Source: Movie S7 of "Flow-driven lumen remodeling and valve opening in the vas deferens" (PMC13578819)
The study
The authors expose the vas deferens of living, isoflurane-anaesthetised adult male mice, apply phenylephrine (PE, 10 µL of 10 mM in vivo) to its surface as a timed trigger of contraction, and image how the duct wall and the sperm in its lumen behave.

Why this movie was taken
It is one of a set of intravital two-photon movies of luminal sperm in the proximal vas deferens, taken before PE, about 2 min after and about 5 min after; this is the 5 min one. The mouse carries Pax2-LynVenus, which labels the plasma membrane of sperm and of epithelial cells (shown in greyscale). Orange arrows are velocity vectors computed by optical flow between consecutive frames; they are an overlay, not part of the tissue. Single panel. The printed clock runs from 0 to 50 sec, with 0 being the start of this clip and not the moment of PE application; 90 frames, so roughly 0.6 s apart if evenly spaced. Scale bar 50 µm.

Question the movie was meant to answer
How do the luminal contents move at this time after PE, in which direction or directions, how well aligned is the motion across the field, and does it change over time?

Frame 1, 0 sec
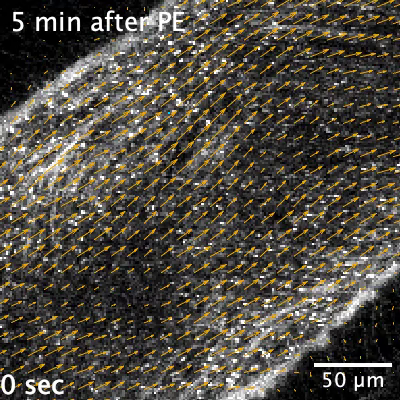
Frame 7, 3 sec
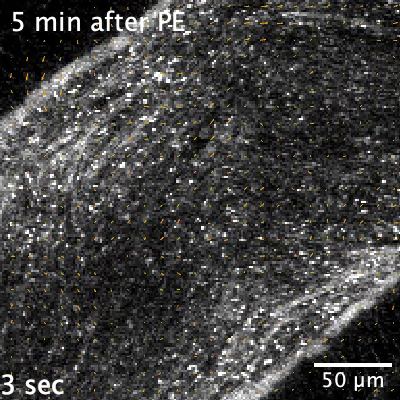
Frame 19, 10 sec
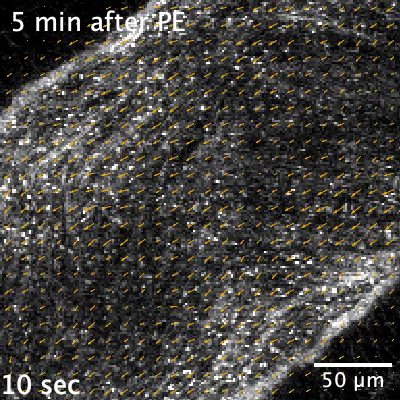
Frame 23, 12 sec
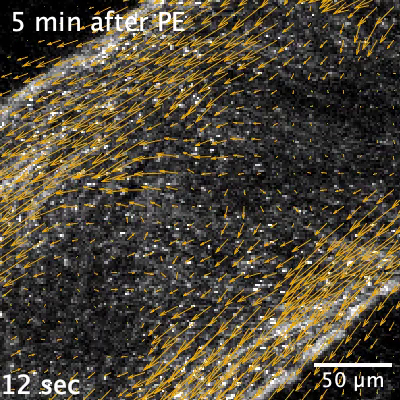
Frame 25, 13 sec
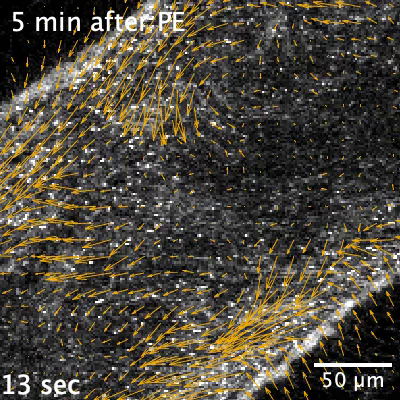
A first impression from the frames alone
Luminal shuttling repeats about every 20 s, with two complete cycles nearly superimposable. The frames show the same order twice: surge, opposed inward wall motion, reversal, decay, rest. Matching stages are about 35 frames apart (onset 19 and 54, first inward wall motion 25 and 60, strong squeeze 26 and 61). The vector patterns at 26 and 61 are strikingly alike. The column comes to rest near 3, 23 and 43 sec, so the tail at the start adds a third interval mark. The third surge comes within a second or two of the expected time. Inference: this regularity suggests a rhythmic driver such as a muscle pacemaker or a recurrent neural or mechanical input, rather than scattered responses to one PE dose. The background describes PE only as a timed trigger and does not predict a rhythm. An occasional deep breath or movement of a neighbouring organ is not excluded.

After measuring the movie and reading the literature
Drug-triggered sperm duct squeezes every 20 seconds
In one 50-second clip taken five minutes after a contraction-triggering drug, the mouse sperm duct squeezed twice about 20 seconds apart while its contents shuttled back and forth; the source paper already reports this rhythm.

The first reader saw the sperm column in the proximal vas deferens surge, reverse, fade and rest about every 20 s, with both walls closing in at each reversal. This holds in the pixels, for one 50 s movie with two squeezes. What it cannot tell us comes first: there is no breathing trace, vehicle control, muscle signal, nerve block or longer recording, so the source of the rhythm is untested.

The clock is even and no frames are looped. Arrow-covered area, a proxy for speed, correlates with itself at 0.95 at 35 frames, or 19.8 s. Three onsets and three decays give intervals of 33 to 36 frames. Because arrows are only an overlay, I masked them and tracked the tissue. In 60 of 89 frame pairs this worked: motion to the lower left builds before each of three surges, and fading motion to the upper right follows. Peak flow and the reversal itself fell in the unmeasurable 29 pairs and rest on the authors' arrows. In two of two squeezes both walls move in by about 12 to 13 um, and no other window in the clip shows this. The claim that the cycles are nearly superimposable is too strong: frame 61 is the best match for frame 26, but at r = 0.49.

Opposed walls point to a squeeze rather than a body movement carrying the field. Before PE the largest joint inward step is under 2 um. At 2 min there is one squeeze. I infer that contraction after PE drives the shuttling. One detail limits this: flow to the lower left starts some 4 to 5 s before this segment narrows, so a neighbouring stretch probably contributes. A pacemaker, nerve input or breathing cue is neither shown nor formally excluded.

The source paper already reports the finding: by 5 min, oscillatory back-and-forth displacement with a period of 23.4 +/- 3.8 s, driven by periodic smooth-muscle contractions. Its caption gives three samples; the image of Fig. 2 could not be opened. Contractions causing pendular flow were also known in isolated epididymal duct.

The lead that remains is weak. At 2 min, in the phase the paper calls ballistic, one squeeze occurs while all 18 measurable pairs flow one way. Two broad humps in arrow area appear only with heavy smoothing, and wall recovery suggests a longer interval, so no rhythm is shown there. The observation is confirmed, its interpretation partly supported, and its novelty nil.

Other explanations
1. Deep breaths or sighs under isoflurane squeezing the exposed duct: ~0.07. For: no breathing trace exists. Against: 0 events in S5, opposed wall motion, 10-15 s relaxation.
2. Contraction in a neighbouring stretch pushing content through this one: ~0.5 as a contributor to the early flow to lower left, which precedes local narrowing while width is near its maximum; ~0.1 as the whole cause, because it does not explain the fast local narrowing. Compatible with the best explanation.
3. Registration, focus or optical-flow artefact as the whole cause: ~0.02. The authors registered frames for drift, so absolute wall position is unreliable; opposed motion survives. Out-of-plane shift could alter the apparent narrowing and was not testable in a single plane.
4. Looped or copied frames: excluded.
5. Irregular responses that happen to be evenly spaced: ~0.1 from this clip alone (two intervals); the paper's 23.4 +/- 3.8 s over its samples lowers it.

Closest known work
Nearest: PMC13578819 (source, opened): same movie, same rhythm, same proposed cause; mean period 23.4 s against ~19.6 s in this clip (1 SD below). Left as new: only the wall displacement values and the order of events in one clip.
PMC3963912 (opened): isolated epididymal duct contracts regularly and spontaneously, contents often show 'oscillating or pendular flow', and noradrenaline raises frequency. Same kind of event; differs in organ, ex vivo setting, and no PE.
PMC3749770 (opened, passages): review citing studies that suggest pacemaker cells in the vas; no flow imaging in those passages.
PMC8024294 (opened, passages): interstitial cells in mouse vas; ANO1 not detected in them; pacemaker role not shown.
PMC9546997 (opened, passages): PE on isolated mouse vas gives a fast, then maintained contraction; passages found do not describe a ~20 s rhythm.
PMC11377391 and PMC9649147: search results only, not opened.

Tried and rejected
Arrow area alone as evidence (confounded by overlay), hence masked correlation and wall edges. Masked correlation fails where arrows are dense: 29 of 89 pairs in S7 and 47 of 65 in S6 unusable; the constant -13 um/s runs in a check are failures, not data. The first lower-wall tracker in S7 was invalid (constant 149.4); in checks one upper and one lower section of S7 and of S6 were unusable. Unfiltered section averages in a check jump for that reason. Ex vivo S3 frame differences cannot separate duct motion from the sperm plume. S6 flow period: two estimates disagree, dropped. Wave direction along the duct not resolvable. Fig. 2 image could not be opened.

